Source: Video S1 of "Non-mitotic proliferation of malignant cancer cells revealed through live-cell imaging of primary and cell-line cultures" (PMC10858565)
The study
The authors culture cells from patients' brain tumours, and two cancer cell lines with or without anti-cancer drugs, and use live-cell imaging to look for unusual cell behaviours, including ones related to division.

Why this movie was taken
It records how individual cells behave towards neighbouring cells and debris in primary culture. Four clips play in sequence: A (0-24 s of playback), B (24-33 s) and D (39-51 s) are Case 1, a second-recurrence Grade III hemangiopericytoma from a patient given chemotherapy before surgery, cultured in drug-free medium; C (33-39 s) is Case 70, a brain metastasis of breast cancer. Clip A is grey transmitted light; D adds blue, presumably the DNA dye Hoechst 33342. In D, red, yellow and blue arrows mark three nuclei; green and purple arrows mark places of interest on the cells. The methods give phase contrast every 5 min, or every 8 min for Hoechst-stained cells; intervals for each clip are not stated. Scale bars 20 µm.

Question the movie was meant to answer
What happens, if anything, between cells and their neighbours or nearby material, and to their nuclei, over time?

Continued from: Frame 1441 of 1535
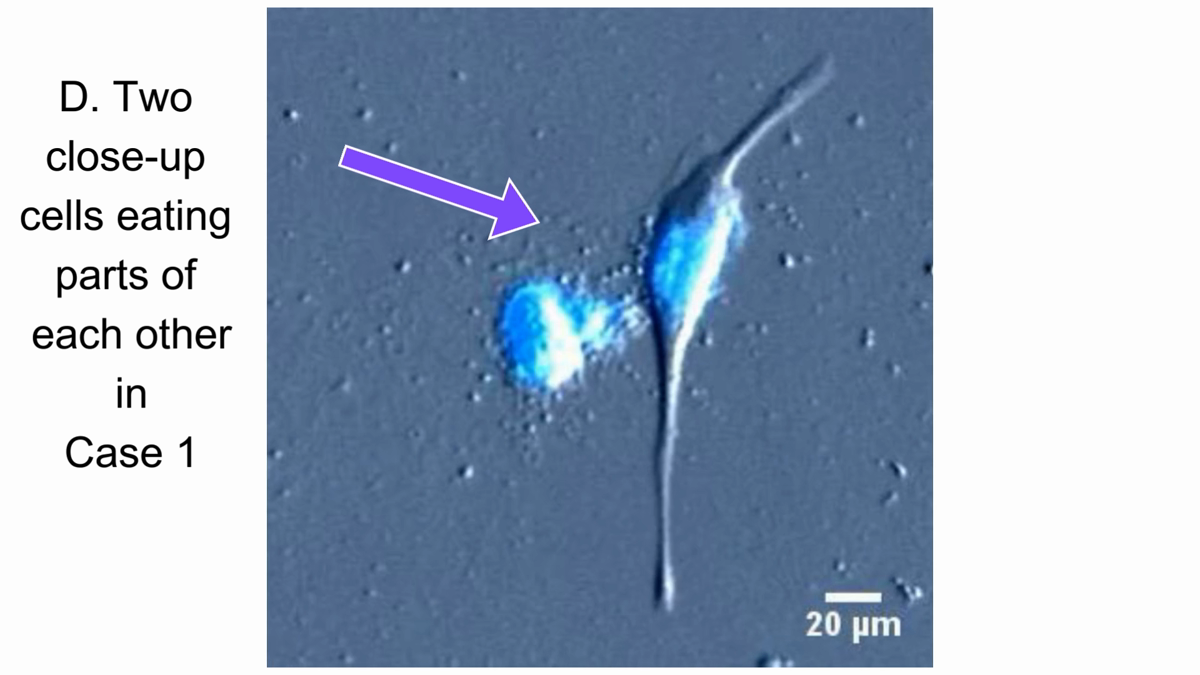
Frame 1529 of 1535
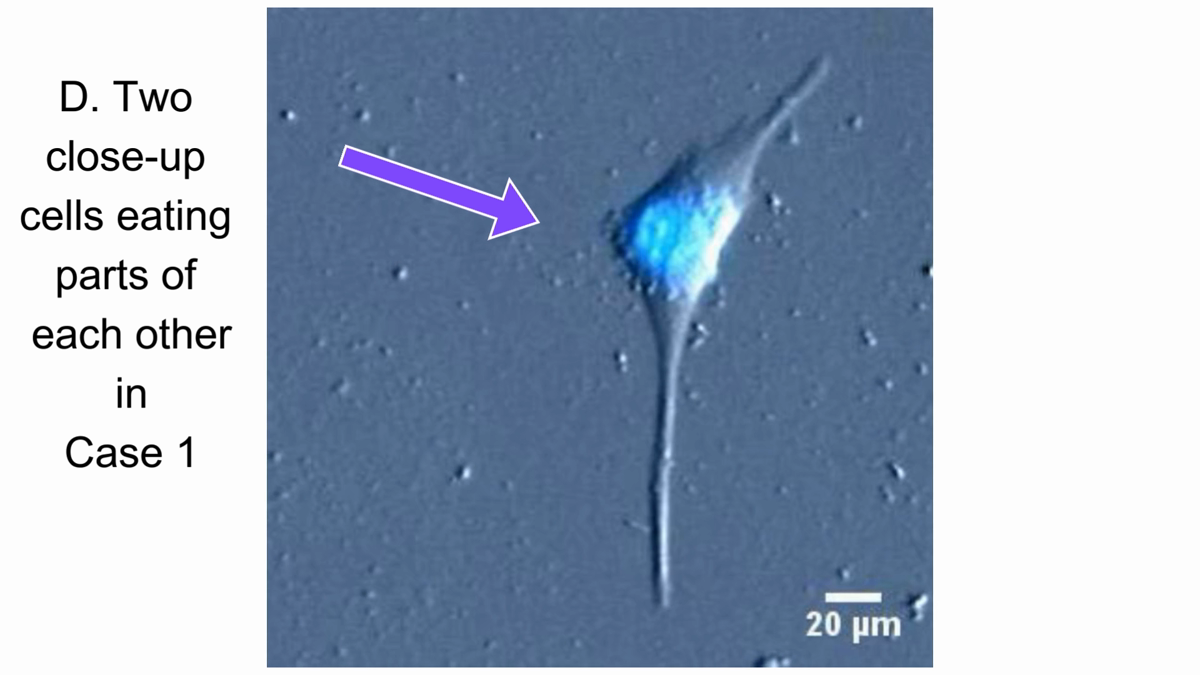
The wide cell has left, and the slender cell respreads alone, so this encounter ends in separation rather than one cell eating the other. The wide cell disappears early, tail included, between one view and the next. The slender cell does not swell at that moment, which argues against whole-cell engulfment. So abrupt a loss suits detachment into the medium, by a dying or weakly attached cell, better than crawling, and weakens my reading of active withdrawal.

The slender cell then broadens over several views. Its flank pushes a blunt corner toward the vacated ground and the bases of both long processes widen, as expected of actin-driven spreading once a neighbour is gone. Its dye now fills a rounder, mottled body, probably one interphase nucleus with paler nucleoli.

Much of the scattered debris disappears with the partner, while small particles fringe the slender cell's margin. Some may be adhering or being ingested, and granular dye at the body's edge could be acquired DNA or lysosomal dye. Exchange of parts remains possible but unproven.

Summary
These tumour cells crawl, adhere, contract, protrude and shed pieces. Those activities gather neighbours and debris, and sometimes probably internalise them. Times are playback, since real intervals are not stated.

In clip A, the central cell closes over a rounded cell attached to it (about 7-13 s), leaving a ring inside its body, and meanwhile loses the end of its long arm, which rounds into a ball. By 17 s it holds a large compartment beside an intact nucleus. Violent contraction then hides the compartment and casts off a smooth ball. Its neighbour flattens against it but stays recognisable to the end.

In clip B, a dying cell bursts (26 s). Its spheres settle around the central cell, lose their relief in place (28 s), then sweep inward (by 30 s); clumps on a second elongated neighbour remain outside.

In clip C, a compact body rounds up, is drawn to a flat breast-tumour sheet, spreads on it and thins away (37-38 s).

In clip D, the junction nucleus's dye stays with the wide cell as a gap opens (41 s) and later blends with it. The wide cell collapses onto the slender cell near 43 s, separates around 48 s, then vanishes. The slender cell respreads alone by 51 s.

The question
The movie answers partly. Cells clearly contact, pull, carry and release neighbours and debris. Uptake of a whole cell is best supported in clip A (frames 213-505), where the captive shortens into a pocket, a closed ring follows, and a large compartment later lies beside the host nucleus; a body above or below the host remains possible. Debris gathering in clip B is clear (frames 781-949), and its flattening before transport makes internalisation probable, not proven. In clip C (frames 1001-1157) the body thins in place without a vacuole, which suits fusion or flattening better than swallowing. Clip D (frames 1161-1529) shows nuclear dye blending and cells separating; neither swallows the other, and transfer of a nucleus or cell parts is unproven. No clip demonstrates digestion.

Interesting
1. The host nucleus in clip A lies against the large compartment, yet stays round with a clear nucleolus (frame 505), and it already lay toward that side before the compartment appeared. Entotic hosts typically have crescent-shaped nuclei around a large vacuole, which can disturb their division (PMC7563411), so this compartment may be softer, or not a classical entotic vacuole. I am fairly sure of the round shape, unsure of its meaning. Membrane, lysosome and nuclear-envelope markers with confocal z-stacks, then following host divisions, would test this.

2. Debris is handled selectively in clip B: many spheres flatten and join the central mass, while clusters travel outside and bare-dish particles stay put (frames 835-997). Cells may sort debris by size, adhesion or exposed phosphatidylserine. Selective carriage is moderately certain, the mechanism a guess. Annexin V, pH-sensitive debris labels and actin inhibitors would help.

3. Cell pieces may pass between cells. Clip A's arm end parts from its cell, rounds up, and is later pulled onto another cell's edge (frames 253-718); clip C's body, with no visible nucleus, melts onto a sheet. The parting and pulling are fairly certain, the absorption a guess. Differently labelled membranes and histones in co-culture would show exchange and its direction, in clip D's encounter too.

